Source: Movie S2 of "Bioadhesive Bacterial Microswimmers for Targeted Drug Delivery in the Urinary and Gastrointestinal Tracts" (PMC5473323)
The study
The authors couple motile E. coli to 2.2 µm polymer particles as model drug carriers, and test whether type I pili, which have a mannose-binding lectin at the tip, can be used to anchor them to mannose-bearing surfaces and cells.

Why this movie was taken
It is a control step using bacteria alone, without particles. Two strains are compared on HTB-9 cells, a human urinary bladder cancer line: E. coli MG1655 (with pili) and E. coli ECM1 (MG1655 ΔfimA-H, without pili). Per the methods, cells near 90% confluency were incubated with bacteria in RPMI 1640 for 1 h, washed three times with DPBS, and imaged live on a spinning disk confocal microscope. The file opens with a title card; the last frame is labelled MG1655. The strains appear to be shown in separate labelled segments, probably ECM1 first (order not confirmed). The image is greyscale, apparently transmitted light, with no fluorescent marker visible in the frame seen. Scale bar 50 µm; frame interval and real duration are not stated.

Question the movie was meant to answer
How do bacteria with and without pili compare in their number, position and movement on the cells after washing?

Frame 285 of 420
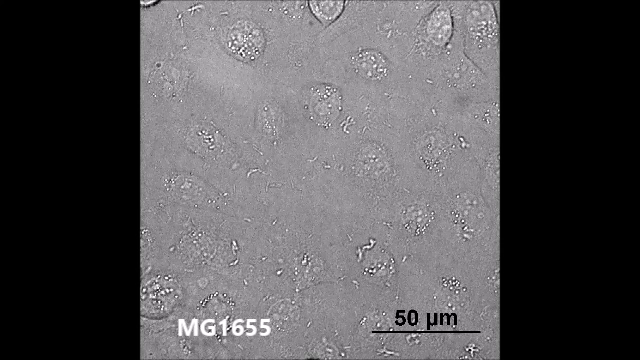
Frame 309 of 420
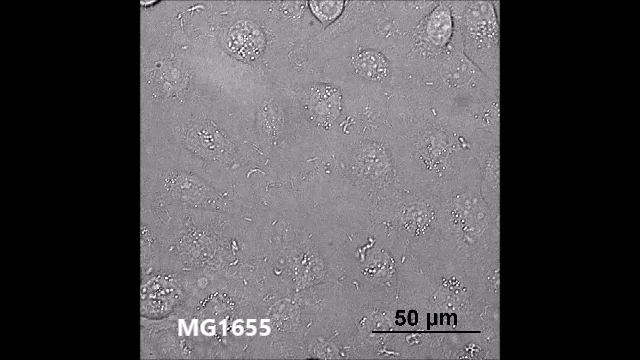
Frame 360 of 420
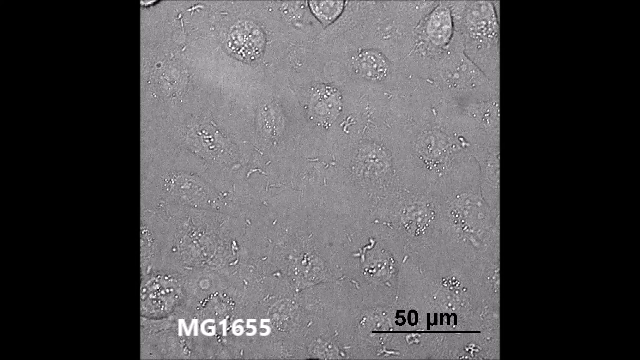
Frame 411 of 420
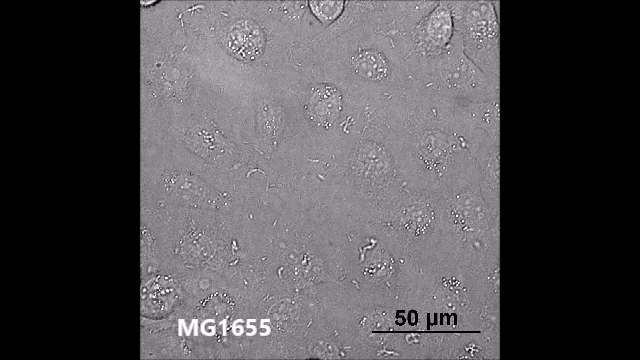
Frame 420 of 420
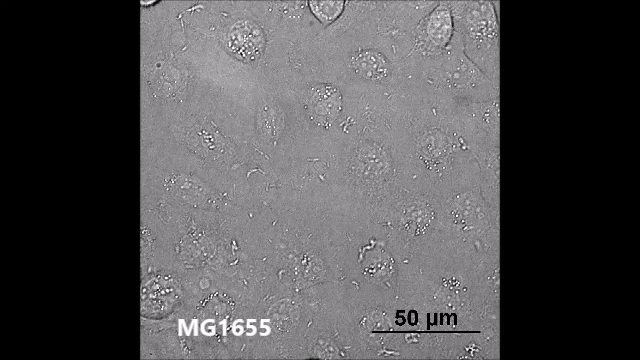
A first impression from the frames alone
A retained bacterium switches between flat and upright and dwells in each posture, instead of rocking continuously. Seen: the bacterium is a tilted rod up to about 339, a compact spot in every sampled frame from 351 to 374, and a rod again from 385 to 420, always at one site. Known: free thermal rocking about a flexible point is fast, so a posture lasting tens of frames suggests something stabilises it. Inference: one pole stays tethered while lateral contacts (pili, possibly flagella) break and re-form, giving a few metastable binding states. The frame interval is unknown, and fast rocking between sampled frames could be missed.

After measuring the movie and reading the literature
Two attached bacteria pause end-on; cause unknown
Two of 13 moving bacteria held on bladder cells tipped from lying to nearly end-on and paused there, probably longer than simple random tilting would give, but the movie cannot show what held them.

What this movie cannot supply comes first: frame rate, absolute tilt, and any comparison without pili or flagellar motors. The cause of the pause is therefore untested.

After washing, many piliated E. coli stay on the bladder cells and move in place. The one singled out is a single continuous object. It lengthens to about frame 329, shortens, is a rimmed spot from about 343 to 378, then becomes a rod leaning the other way. Fitted length goes from 8.9 px to below 1 px and back to about 6. Drift is negligible. Because about a fifth of frames are near-duplicates, the spot lasts 25 unique frames.

Of 13 mobile bacteria examined, two behave this way: this one and a neighbour at (403,259), end-on for 43 unique frames. The others tilt briefly or stay rods. The two-posture wording is too strong for the target, whose rod lengths are broad; only the end-on posture looks held.

Is the pause more than random wandering? Tests disagree. The first reader assumed thermal rocking is fast, which needs a known frame rate; at real-time playback the measured angular diffusion would be close to my estimate for a passive rod held at one end. Counting in frames avoids this. Synthetic rods without defocus look like spots only within about 13 degrees of upright. At that cut free wandering gives so long a spot in at most 2.6% of cells, and the neighbour's in at most 0.2%. A constant upright bias does not help: it then rarely lets the rod lie down. Against a hold, a looser cut of 20-27 degrees gives 7-29%, my defocus model did not reproduce the observed spots, and the target's spot still wanders within the range that free wandering allows. The neighbour's end-on phase wanders more, so it is not rigidly fixed.

I therefore withdraw plain thermal wandering as the leading account, to about 30%. A hold that comes and goes gets about 45%, with pili only one candidate beside flagellar thrust.

The paper reports 'tumbling movement in their place' without measuring it; its figures and stills give no timing. The nearest opened study describes reversible tethers and slow confined motion in cocci on glass. What remains new is micrometre tilt with end-on pauses in two bacteria on host cells. Pilus-free bacteria are too few to compare and the other movie has no cells. Next: many cells at a known frame rate with calibrated tilt, with free mannose and without motor function.

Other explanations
1) Free rotational wandering of a pole-held rod, made to look dwelt because near-upright rods look alike. For: broad lengths, slow drift; if playback is near real time (24 unique frames/s, unverified) D is about 0.05-0.1 per s, near my slender-rod estimate of about 0.09 per s for a 2.5 um rod, so the premise that thermal rocking must be fast is not secure. Against: the 13-degree calibration and the two-of-13 count. About 0.3. 2) Constant soft upright bias (pole-clustered pili, cell-surface coat, wall). Against: joint probabilities stay <=0.045. About 0.15. 3) Focus, replacement or a granule. Against: local change, continuous object, drift <=0.04 px. About 0.1, mostly optical tricks near focus. Within the hold (0.45): pilus or other lateral contacts breaking and re-forming about 0.2; flagellar thrust or motor-state changes pressing a pole to the surface, or another cause, about 0.25. None tested. C's end-on centroid moves 1.53 px2 at lag 8, so C is not rigidly fixed.

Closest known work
PMC5491521 (opened) is nearest: adhering cocci on glass show confined Brownian motion with position memory up to seconds, read as reversible tethers detaching and re-attaching. Same idea; differs in nanometre motion of cocci on glass. Left as new here: micrometre tilt of a rod on a cell, with end-on pauses in 2 of 13, untested cause. PMC5473323 (opened): same movie, in-place 'tumbling', unmeasured. PMC3683016 (opened): type I pili of E. coli as extensible tethers under flow; no posture dwell in passages read. PMC8755817 (opened): E. coli landing; passages found do not cover tilt. PMC9470858 (abstract opening only). A recalled paper on E. coli as patchy colloids could not be found or opened; lead only, and it may already cover pivoting.

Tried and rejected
Threshold length splits faint rods and dips even in stuck rods. First fit gave no output. Drift, splice and replacement rejected. ECM1 as control: too few. Free wandering as leading account (my first version) demoted after calibration and bias simulations. My defocus calibration is inconclusive: it floors at about 2.4-3.0 px for every tilt, unlike the data. The 'chosen from 13 cells' argument at 20-27 degrees dropped: with a 13-degree cut the chance of at least one is 0.17 at D 0.002 and 0.00-0.29 over D 0.0015-0.0045, and there are two.

